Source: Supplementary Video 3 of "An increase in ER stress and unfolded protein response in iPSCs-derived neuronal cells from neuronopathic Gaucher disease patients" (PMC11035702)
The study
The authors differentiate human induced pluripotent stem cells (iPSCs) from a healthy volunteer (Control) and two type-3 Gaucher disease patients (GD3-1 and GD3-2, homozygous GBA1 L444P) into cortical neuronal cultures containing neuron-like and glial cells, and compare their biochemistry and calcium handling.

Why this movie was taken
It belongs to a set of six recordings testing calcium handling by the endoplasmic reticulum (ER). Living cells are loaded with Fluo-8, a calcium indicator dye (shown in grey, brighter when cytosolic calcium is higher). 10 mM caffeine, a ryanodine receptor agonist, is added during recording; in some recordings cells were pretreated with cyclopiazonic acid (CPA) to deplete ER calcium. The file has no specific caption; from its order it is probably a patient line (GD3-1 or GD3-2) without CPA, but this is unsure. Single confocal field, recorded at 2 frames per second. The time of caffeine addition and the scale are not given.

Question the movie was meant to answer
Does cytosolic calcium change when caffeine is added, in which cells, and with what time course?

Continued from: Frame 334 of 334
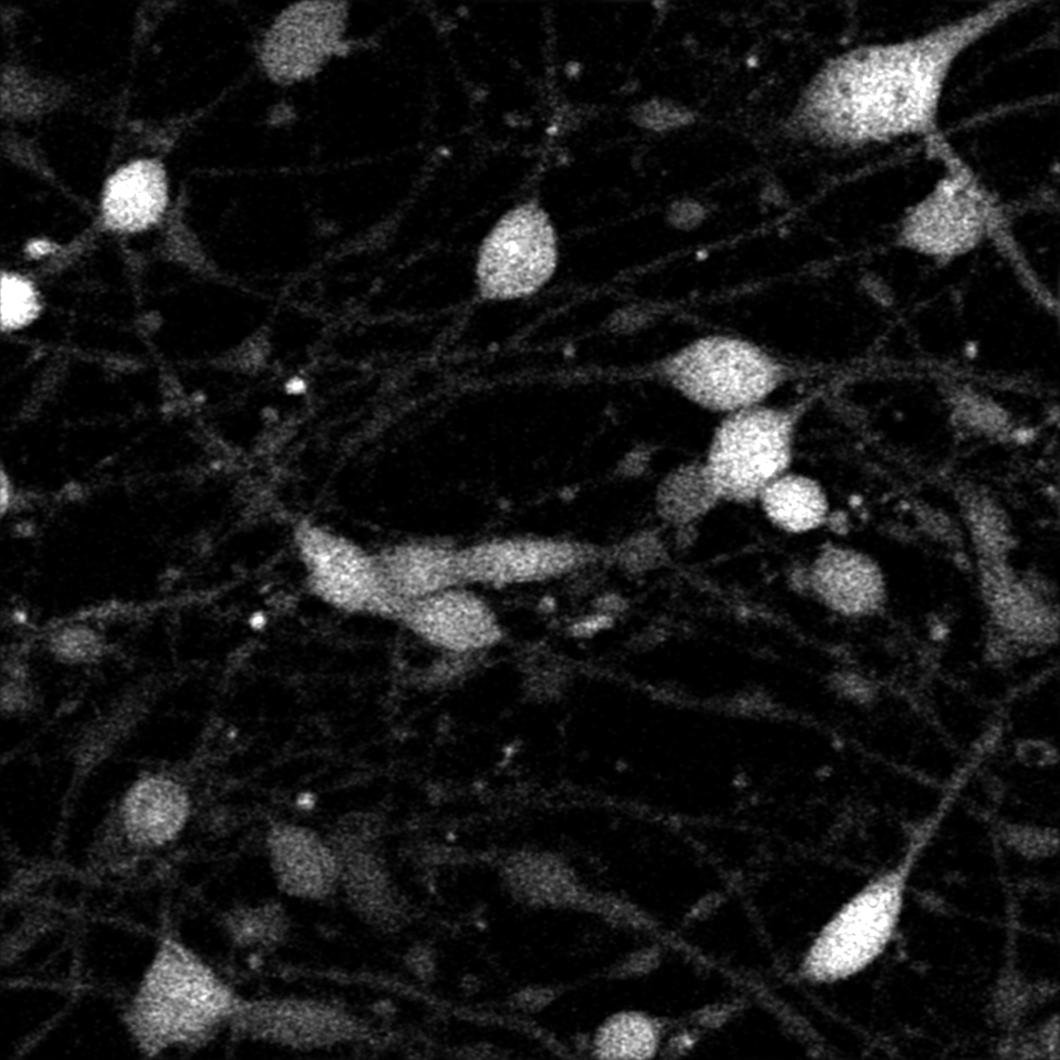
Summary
Neural cells keep cytosolic calcium low by pumping it out and, through SERCA, into the ER. Caffeine makes ryanodine receptors open at resting calcium, emptying that store. Most somata stayed near baseline until a disturbance, probably the caffeine addition, at about 10–12 s: loose debris moved, neurites beaded and somata swelled by about a tenth, both reversibly. Calcium then rose in staggered groups. The teardrop soma led from about 14 s; the chain cells followed almost together at about 19–23 s; the oval soma and large upper-right neuron climbed at about 23–33 s; and a slow group, including the left-edge cell and the soma below the upper-right neuron, peaked only at about 45–70 s. The steep rises fit release feeding on itself; the slower ones suggest leakier release, more buffering or calcium entry. Small spindle cells cleared half their rise in roughly 20–35 s, large somata much more slowly. By the end (166 s) the small cells were near rest, the chain's tapered and middle cells had lost most of their visible rise, and the teardrop, oval, upper-left and left-edge somata remained clearly raised. Somata that responded little lost about a tenth of their signal or less, so bleaching explains little of the decline.

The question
The movie answers partly. Cytosolic calcium rises after the presumed caffeine addition in most cells, reaching at least 1.5 times rest over about two thirds of the initially unsaturated soma area. Only a few somata, at the top and in the lower left, stay nearly flat; the dim round cell rises late by about a third. Frames 30–45 show the first onsets, frames 52–66 the late responders, frames 66–138 the slow group, and frames 138–334 the decline. Rises take about 3 s to over 30 s; decay takes tens of seconds in small cells and minutes in large somata. Clipping hides the peaks of the brightest somata and makes their plateaus uninformative. The addition is unmarked, and swelling or shear could also raise calcium; however, in another recording of the set neurites bead in the same way while calcium rises little, so that stress alone need not produce the large response. One further recording resembles this one and the remaining three show little rise, as expected if store content or cell line differs, but their conditions are not stated. This field cannot prove an ER source or a disease effect, and shape cannot assign neuronal or glial identity.

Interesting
1. The round cell at the left edge starts among the first but climbs for about 40 s, is mostly clipped by frame 117 (58 s) and stays so at the end while others recover. Continued store-operated or voltage-gated entry, or failing extrusion, could explain this. The rise is clear, the mechanism uncertain. Removing external calcium or blocking Orai and voltage-gated channels during the plateau, at lower detector gain, would test it.

2. The touching chain cells rise within seconds of each other, including the small right-end cell, which triples its dim resting signal but then recovers far sooner than the large ones. They may share lineage, store filling or gap junctions, while size may set the speed of clearance. Confidence in the timing is good and in coupling low. Gap-junction blockers, dye transfer and faster imaging with tetrodotoxin would help.

3. The thin curved cell beneath the chain responds twice: a gradual rise at about 25–35 s, then an abrupt one within 1 s at about 95 s that largely clears within 15 s. It may be glia using IP3-driven release, or a neuron firing. Both events are fairly certain, the identity a guess. GFAP/MAP2 staining after imaging and IP3-receptor or purinergic inhibitors would test this.

